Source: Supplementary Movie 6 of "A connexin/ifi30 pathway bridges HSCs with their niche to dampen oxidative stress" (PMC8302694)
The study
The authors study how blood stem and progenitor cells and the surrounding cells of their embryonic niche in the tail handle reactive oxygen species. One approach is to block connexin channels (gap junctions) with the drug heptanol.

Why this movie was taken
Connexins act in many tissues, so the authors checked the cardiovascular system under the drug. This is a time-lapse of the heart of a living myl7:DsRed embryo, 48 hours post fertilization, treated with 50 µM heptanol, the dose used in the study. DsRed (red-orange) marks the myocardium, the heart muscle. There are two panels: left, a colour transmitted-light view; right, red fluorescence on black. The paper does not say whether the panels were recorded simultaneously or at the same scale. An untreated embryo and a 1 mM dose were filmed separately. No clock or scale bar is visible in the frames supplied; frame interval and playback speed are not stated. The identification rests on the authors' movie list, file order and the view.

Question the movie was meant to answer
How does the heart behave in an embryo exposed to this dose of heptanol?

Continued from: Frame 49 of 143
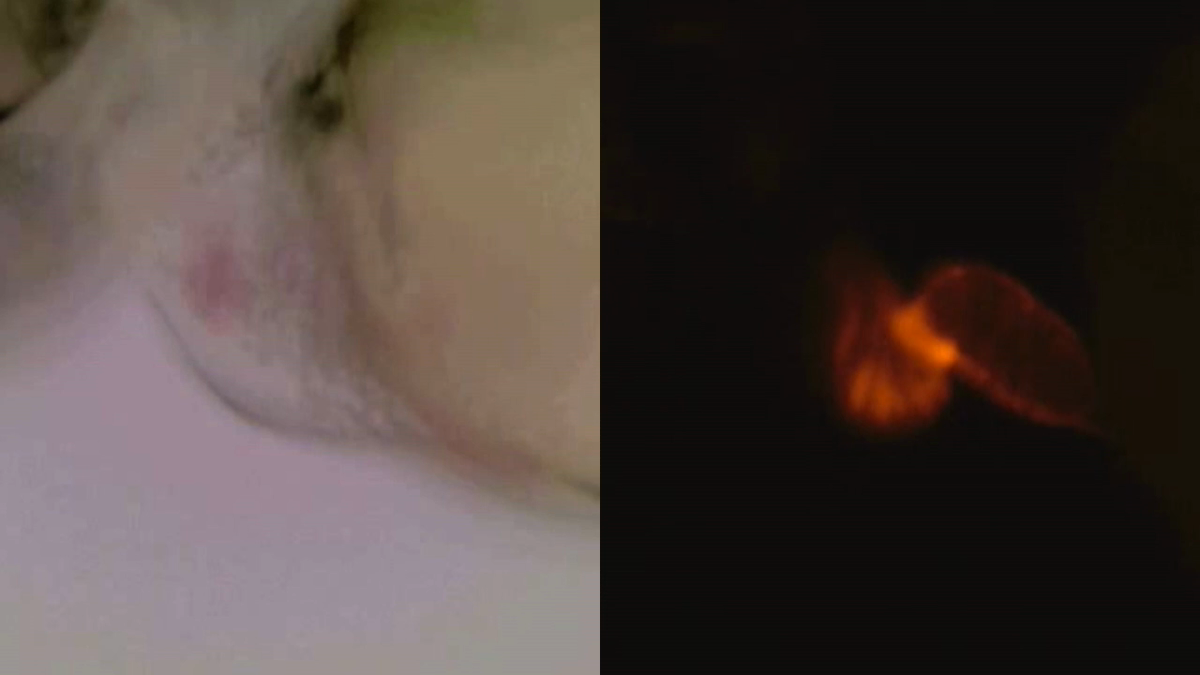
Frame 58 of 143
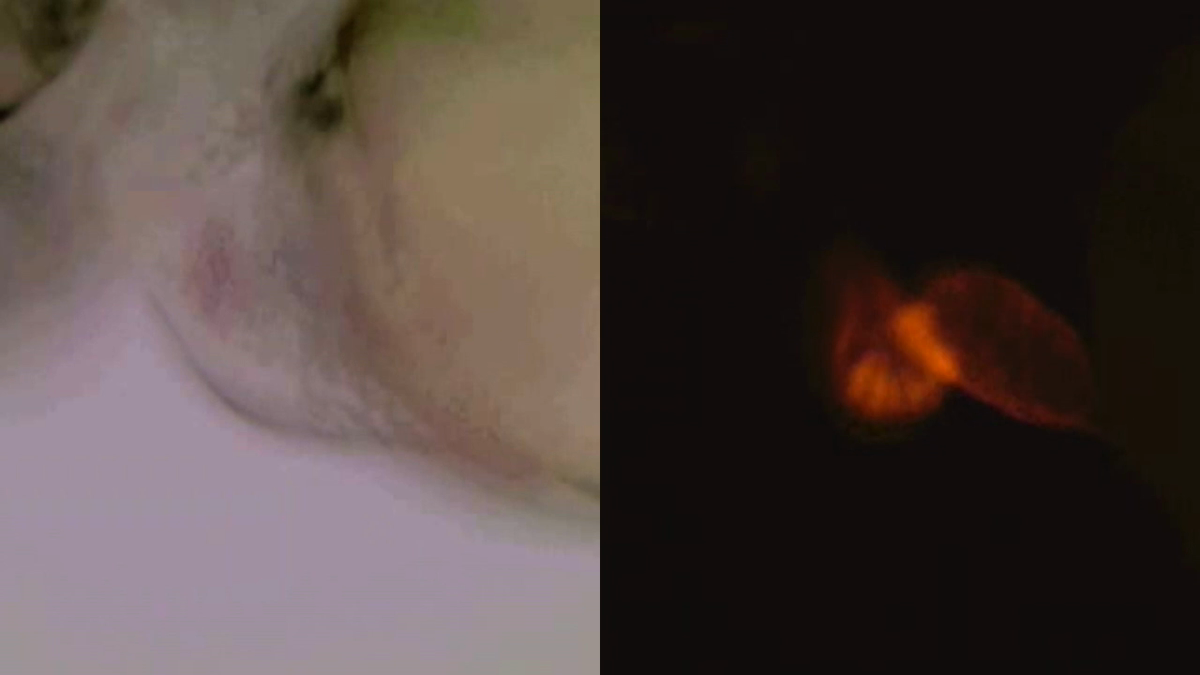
The ventricle reaches fuller filling and then contracts, giving another coordinated beat under 50 µM heptanol. At frame 52 the ventricular ridges blur and spread, and the wall beside the junction rounds outward. By then the atrium's lower wall has already swung outward and the atrioventricular band has lengthened, so the atrium has probably finished shortening and the junction is being pulled toward the ventricle; the fullest moment likely fell between frames 49 and 52. By frame 55 the ventricle's lower wall has drawn up, and by frame 58 the ridges are sharper and crowded along the lower ventricular wall, with no region visibly left bulging. The atrium stays broad behind a thin lower wall, as expected of relaxed muscle taking in venous blood.

This favours partial filling at frame 49 over early contraction. The frames between filled images vary from beat to beat, but with about one distinct image every three frames that need not mean an irregular heart, and drug-induced irregularity is neither shown nor excluded.

Blood in the head-side patch narrows by frame 58, consistent with partial ejection, but panel timing remains uncertain.

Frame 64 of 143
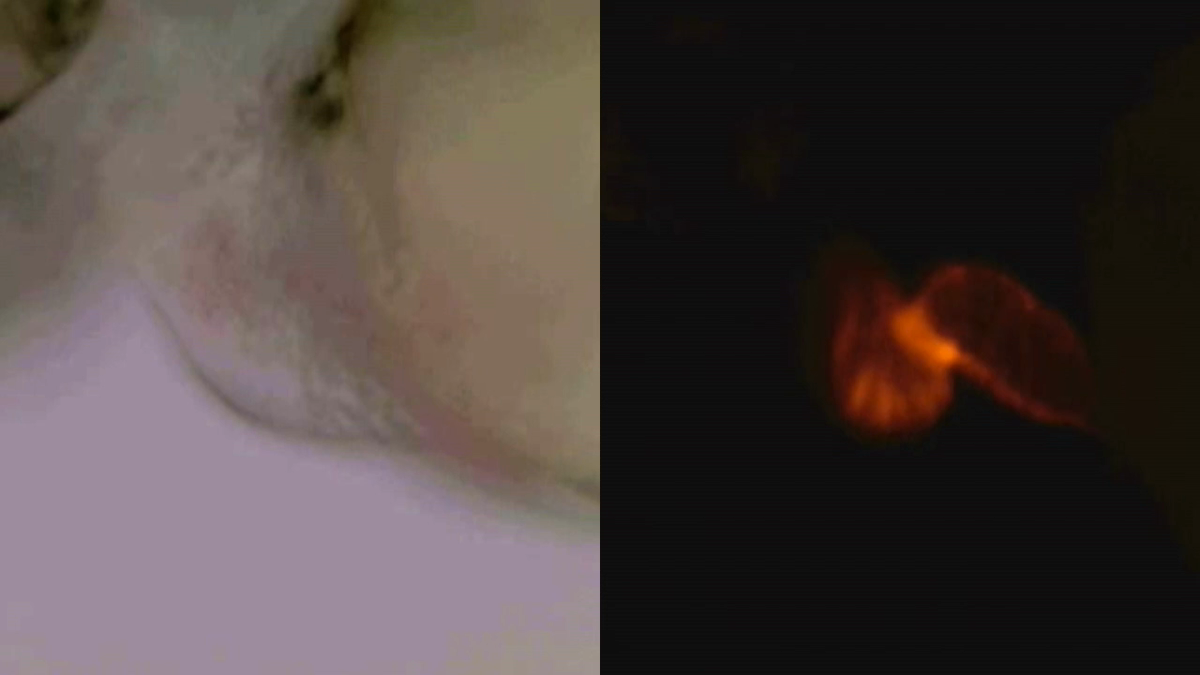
The heart starts its next filling step: the ventricle relaxes and widens as the atrium shortens. The contracted shape holds through frame 60. At frame 61 a bright spot returns at the lower end of the atrioventricular band and the atrium's lower wall straightens slightly. By frame 64 the ventricle's outer wall has dropped, its ridges have spread, and the atrium's lower wall has pulled further inward. The atrial roof dips on the yolk side while still doming near the junction, which could fit contraction starting at the venous inflow and sweeping toward the ventricle, although folding or tilt could look similar.

This sequence closely repeats frames 46 and 49, so under 50 µM heptanol the contracted ventricle again gives way to atrial shortening and ventricular filling in the same order. That repeatability argues against fragmented excitation. The number of frames between the two sequences is not a reliable beat interval at this sampling.

The head-side blood patch fades at frame 64, but the transmitted view changes tone and detail across the whole field at that step, so I do not read it as ejection.

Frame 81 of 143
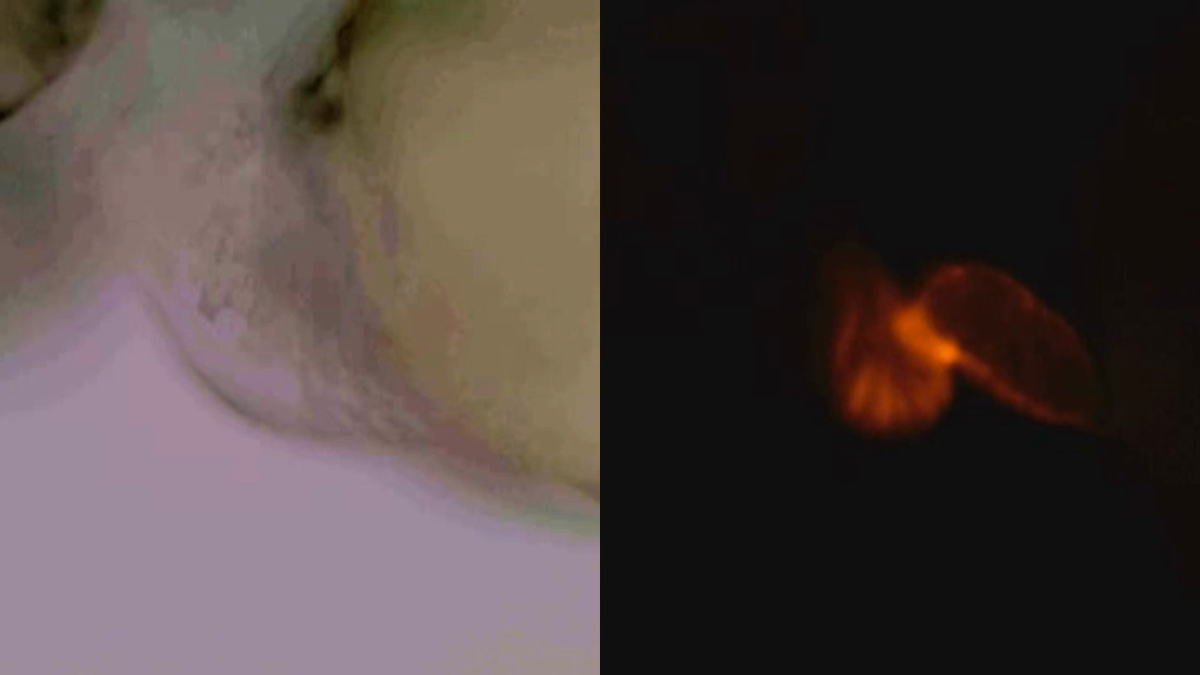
The heart completes more coordinated contraction and filling under 50 µM heptanol. From the partly filled shape at frame 64, the ventricle is contracting by frame 67 and tightens by frame 70, drawing its lower wall up and crowding its ridges, while the atrium's lower wall bows out as it refills. The contracted shape persists to frame 75, with the bright spot returning at the lower end of the atrioventricular band. At frame 78 the ventricle is round and full and the atrial roof has sunk, consistent with atrial emptying.

At frame 81 the ventricle is ridged and less full, the atrium domes and its lower wall lies well in. This matches frame 64, which followed a contracted ventricle and so was the start of filling. The ventricle has therefore probably contracted and begun to refill between frames 78 and 81, unseen; early systole is the weaker alternative. Beats are evidently passing between images, so intervals here do not measure the rhythm or prove 1:1 coupling.

Blood forms the head-side patch by frame 73, before the DsRed ventricle fills, so the panels remain offset. Its disappearance at frame 81 coincides with an image-wide shift and cannot be read as ejection.

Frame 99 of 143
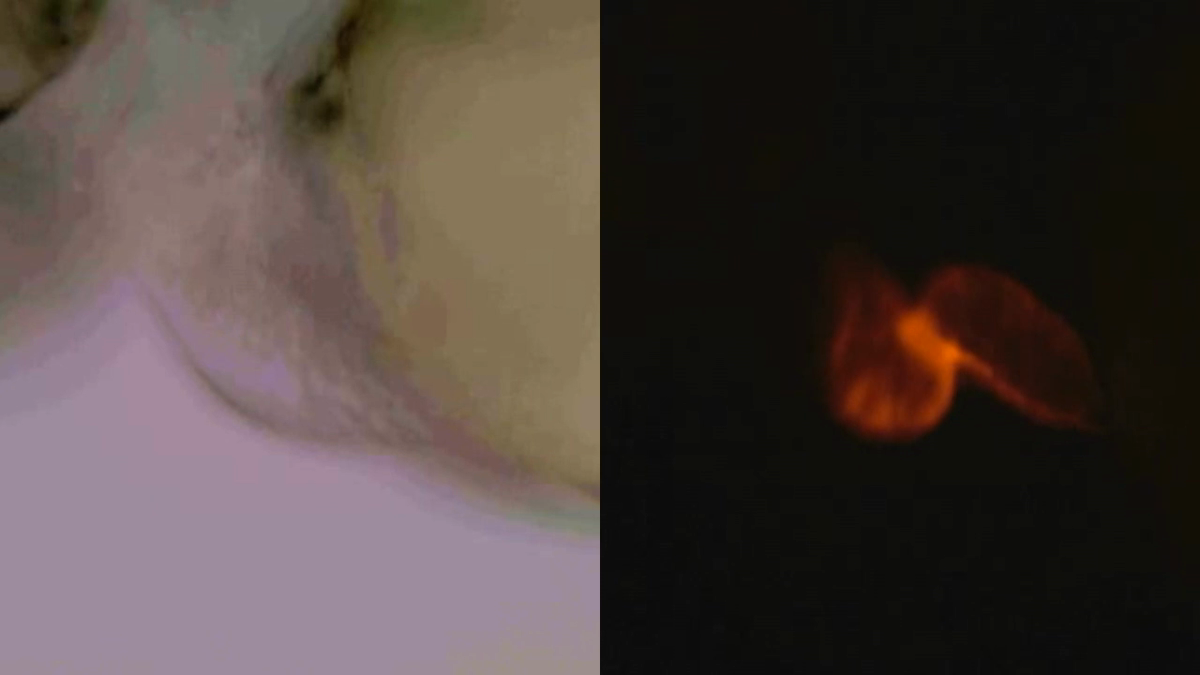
The heart keeps contracting and refilling under 50 µM heptanol. The ventricle tightens at frames 84 and 87, drawing up its lower wall and crowding its ridges, while the atrium's lower wall bows out as it takes in venous blood. At frame 93 the ventricle is large, the atrial roof low and the atrioventricular band long, an arrangement that earlier led into contraction.

A different part of the cycle follows. At frame 96 the band is short with a bright spot and the atrium's lower wall has pulled well in; by frame 99 the ventricle is rounder, with softer ridges. Filling thus continues from the spot-marked shape, which supports reading that shape, also seen at frames 64 and 81, as atrial shortening and not early systole. A contraction probably passed unseen between frames 93 and 96. Atrial shortening still precedes full ventricular filling, probably with enough connexin coupling left.

In the transmitted view, redness changes little beside the yolk and no compact head-side patch re-forms; fine detail is poor here, so this panel does not independently show blood following the beat.

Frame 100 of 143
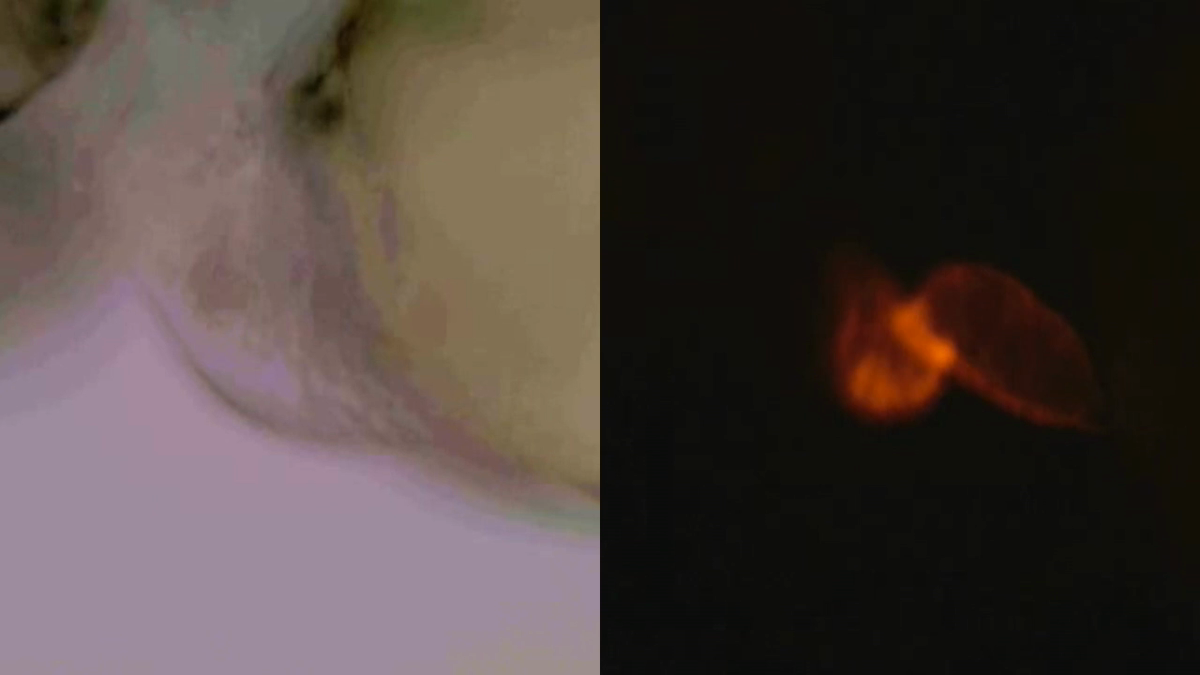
The ventricle is contracted again one frame after it looked full, under 50 µM heptanol, while the atrium is larger. The ventricle's lower wall has drawn up to the atrioventricular junction, closing much of the lumen that was open at frame 99. The atrium's lower wall has swung outward and its roof has lifted slightly, as expected when relaxing atrial muscle takes in venous blood. The atrioventricular band is short with its bright lower spot, as in other images taken just after contraction, so this is probably the end of systole rather than its middle, and the contraction itself fell between images.

The visible wall has shortened together, which again suggests that excitation recruits the ventricle as a unit. The drop from full to fully contracted in one step, where other contractions took several images, shows how unevenly the beat is sampled; the interval since earlier contractions therefore cannot show that no beat was dropped.

In the transmitted view, a faint head-side patch re-forms while the DsRed ventricle is small, so the panels stay out of step.

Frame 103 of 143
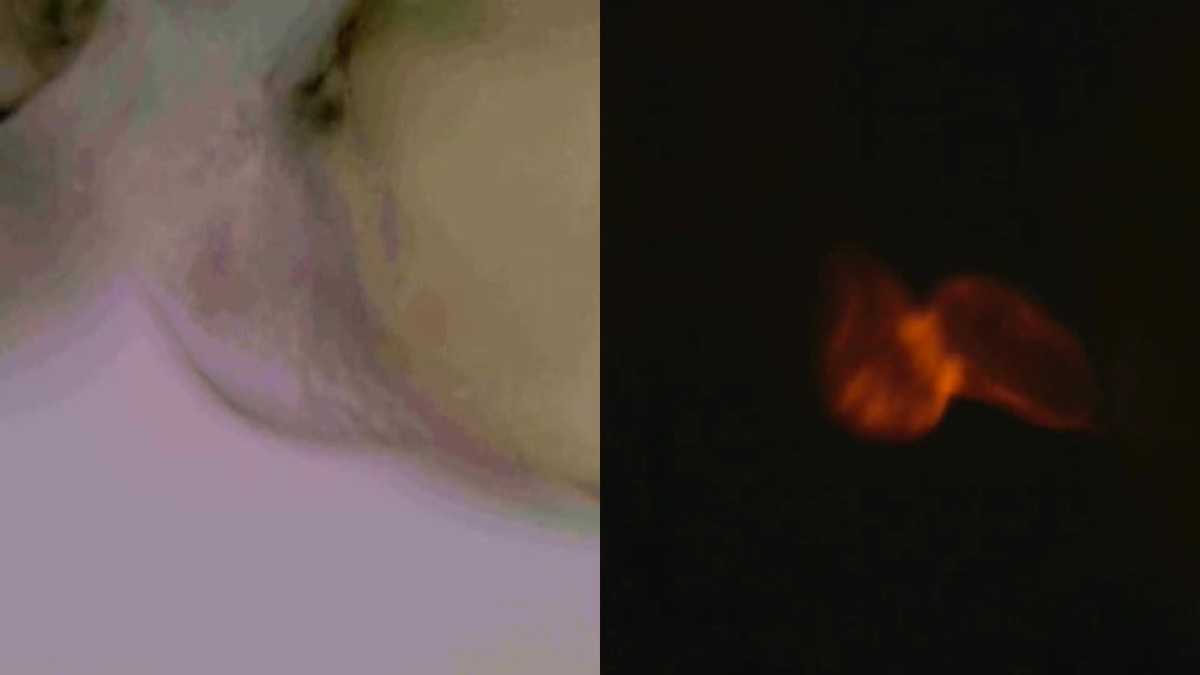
The ventricle is full again under 50 µM heptanol. After holding its contracted shape through frame 102, it is enlarged at frame 103: its lower wall has dropped away from the atrioventricular junction, its ridges have spread and its lumen has reopened. The atrium is shallower because its roof has sunk. Its lower wall near the junction has not pulled inward; it has moved slightly outward with the long, bent atrioventricular band, probably drawn by the ventricle. As at frames 22 and 34, the heart is therefore probably at or just past peak filling, and the atrial shortening that filled it fell between images.

The ventricle went from full to contracted to full again between frames 99 and 103, far faster than the spacing of earlier filled images would suggest. Sparse images of a faster beat explain this, so the spacing cannot support regular 1:1 conduction. The alternation itself remains solid evidence that both chambers are recruited.

The head-side blood patch deepens slightly, consistent with filling, though this single match does not show that the panels are synchronised.

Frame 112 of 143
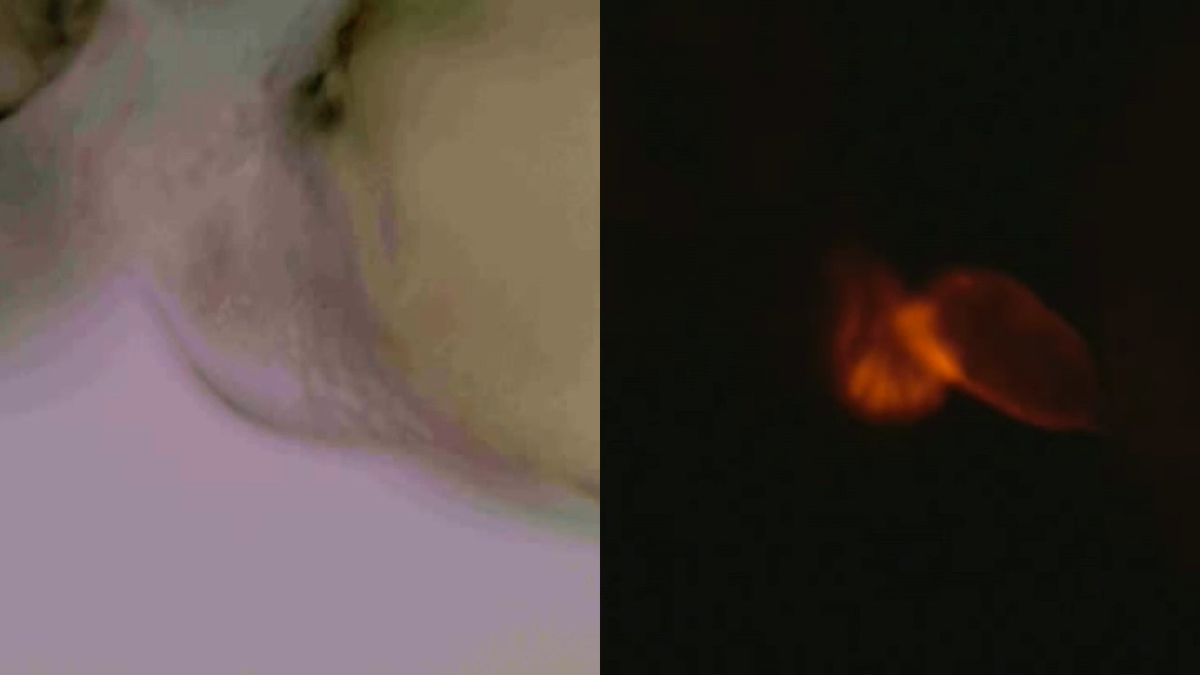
The ventricle contracts again under 50 µM heptanol as the atrium refills, and this beat is followed unusually closely. The filled shape holds through frame 105. By frame 106 the ventricle's lower wall has drawn up, by 109 its muscle crowds into radiating ridges around a smaller lumen, and by 112 it is tighter still. The ridges gather across the whole visible wall, so excitation still appears to recruit the ventricle as a unit. The atrium's lower wall swings outward and thins and its roof then lifts, as expected when relaxed muscle stretches around venous blood. The bent atrioventricular band straightens and shortens, probably as the two chambers change how they pull on it.

The same order of shapes appeared at frames 22 to 28 and 52 to 58, so these images probably follow a real contraction rather than chance samples of separate beats. Frame 100 showed only the end of such a contraction because the sampling is uneven. Without a time scale this still cannot reveal slowed conduction.

The transmitted view is too coarse here for the slight paling on the head side to be read as ejection.

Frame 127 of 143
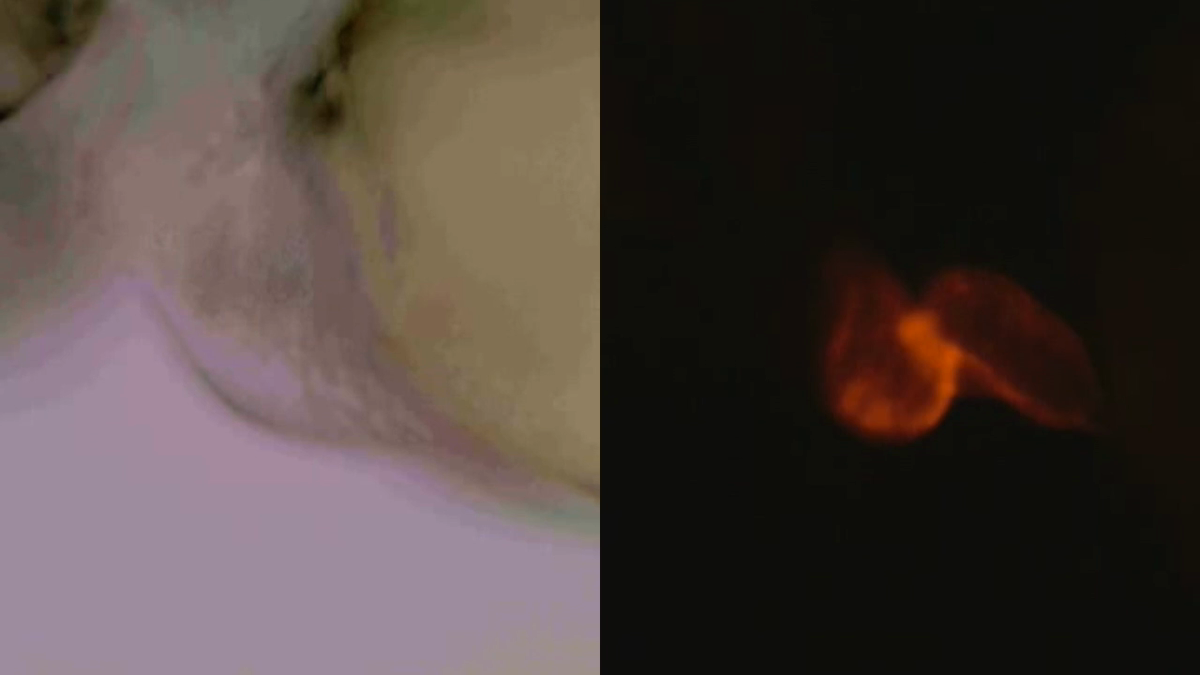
The heart ends this stretch with the ventricle full and the atrium shortened, so both chambers still alternate under 50 µM heptanol. From the contracted shape, the bright spot returns at the lower end of the atrioventricular band by frame 117, and at 118 the ventricle is already widening while the atrium's lower wall pulls inward: atrial shortening at the start of filling. By 122 the band is long, the atrial roof low and its lower wall bowed outward, the arrangement that follows peak filling; by 125 the ventricle has tightened, so 122 was probably early systole and not a weak or failed beat. At 127 the ventricle is round around an open lumen and the atrium's lower wall has pulled inward, consistent with atrial muscle having driven blood across the junction.

The images from 106 to 125 thus trace one beat through contraction, atrial shortening and the next contraction, although peak filling is missed. Full filling so soon after 125 means part of another beat was skipped.

Redness deepens between the yolk and head side by frame 119, then fades by 125 while the DsRed ventricle goes on to fill, so the panels are still out of step.

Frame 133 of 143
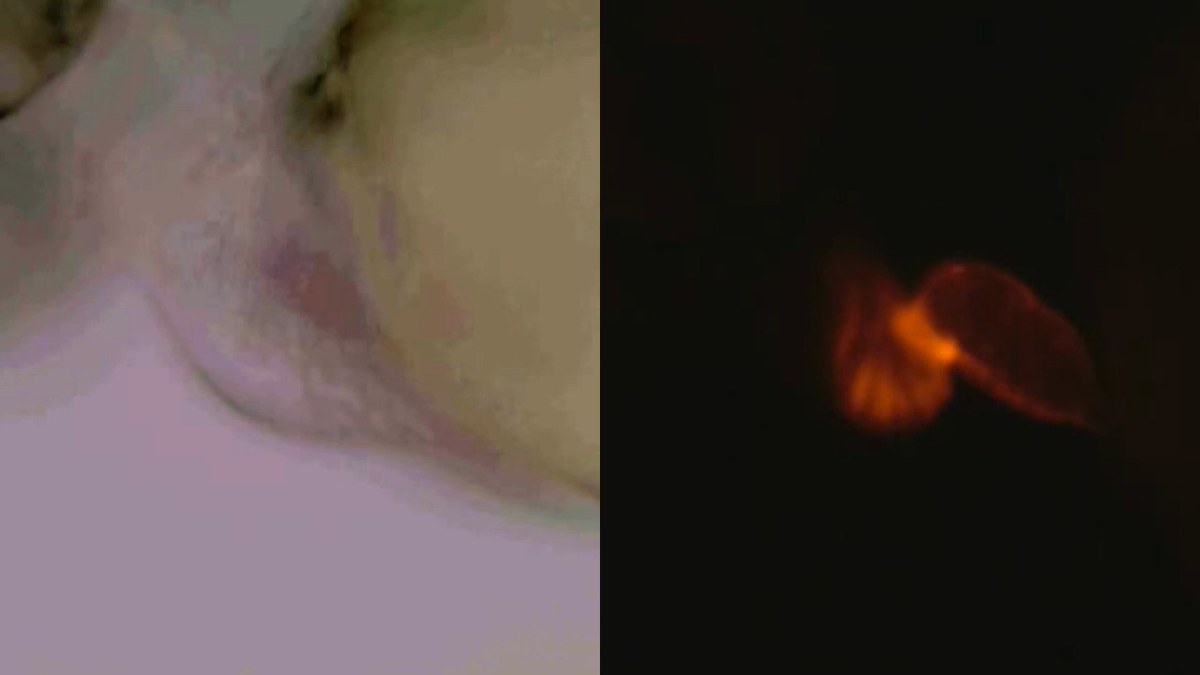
The ventricle goes from full to partly filled under 50 µM heptanol, probably by way of a contraction that falls between images. The filled shape persists almost unchanged through frame 132, with the atrial roof settling a little lower. At frame 133 the ventricular muscle gathers into radiating ridges across the visible wall and its outer edge lies further in. The atrium is deeper, its roof lifted over a lower wall that stays drawn in, and the atrioventricular band is short with its bright lower spot.

The ventricle is still fairly large, so early systole is possible. But in every stretch followed closely, contraction began with a long band and an outward-bowed atrial wall, whereas this short, spot-marked band appeared as a contracted ventricle started to refill, as at frames 49, 64 and 118. Early filling is therefore more likely. The shared ridging favours recruitment of the ventricle as one unit, and the persistent full shape before it need not mean a pause, because repeated frames would look identical.

Reddened blood appears beside the yolk at frame 130 and spreads by 133, but its edges are blocky and its timing against the DsRed heart is unknown.

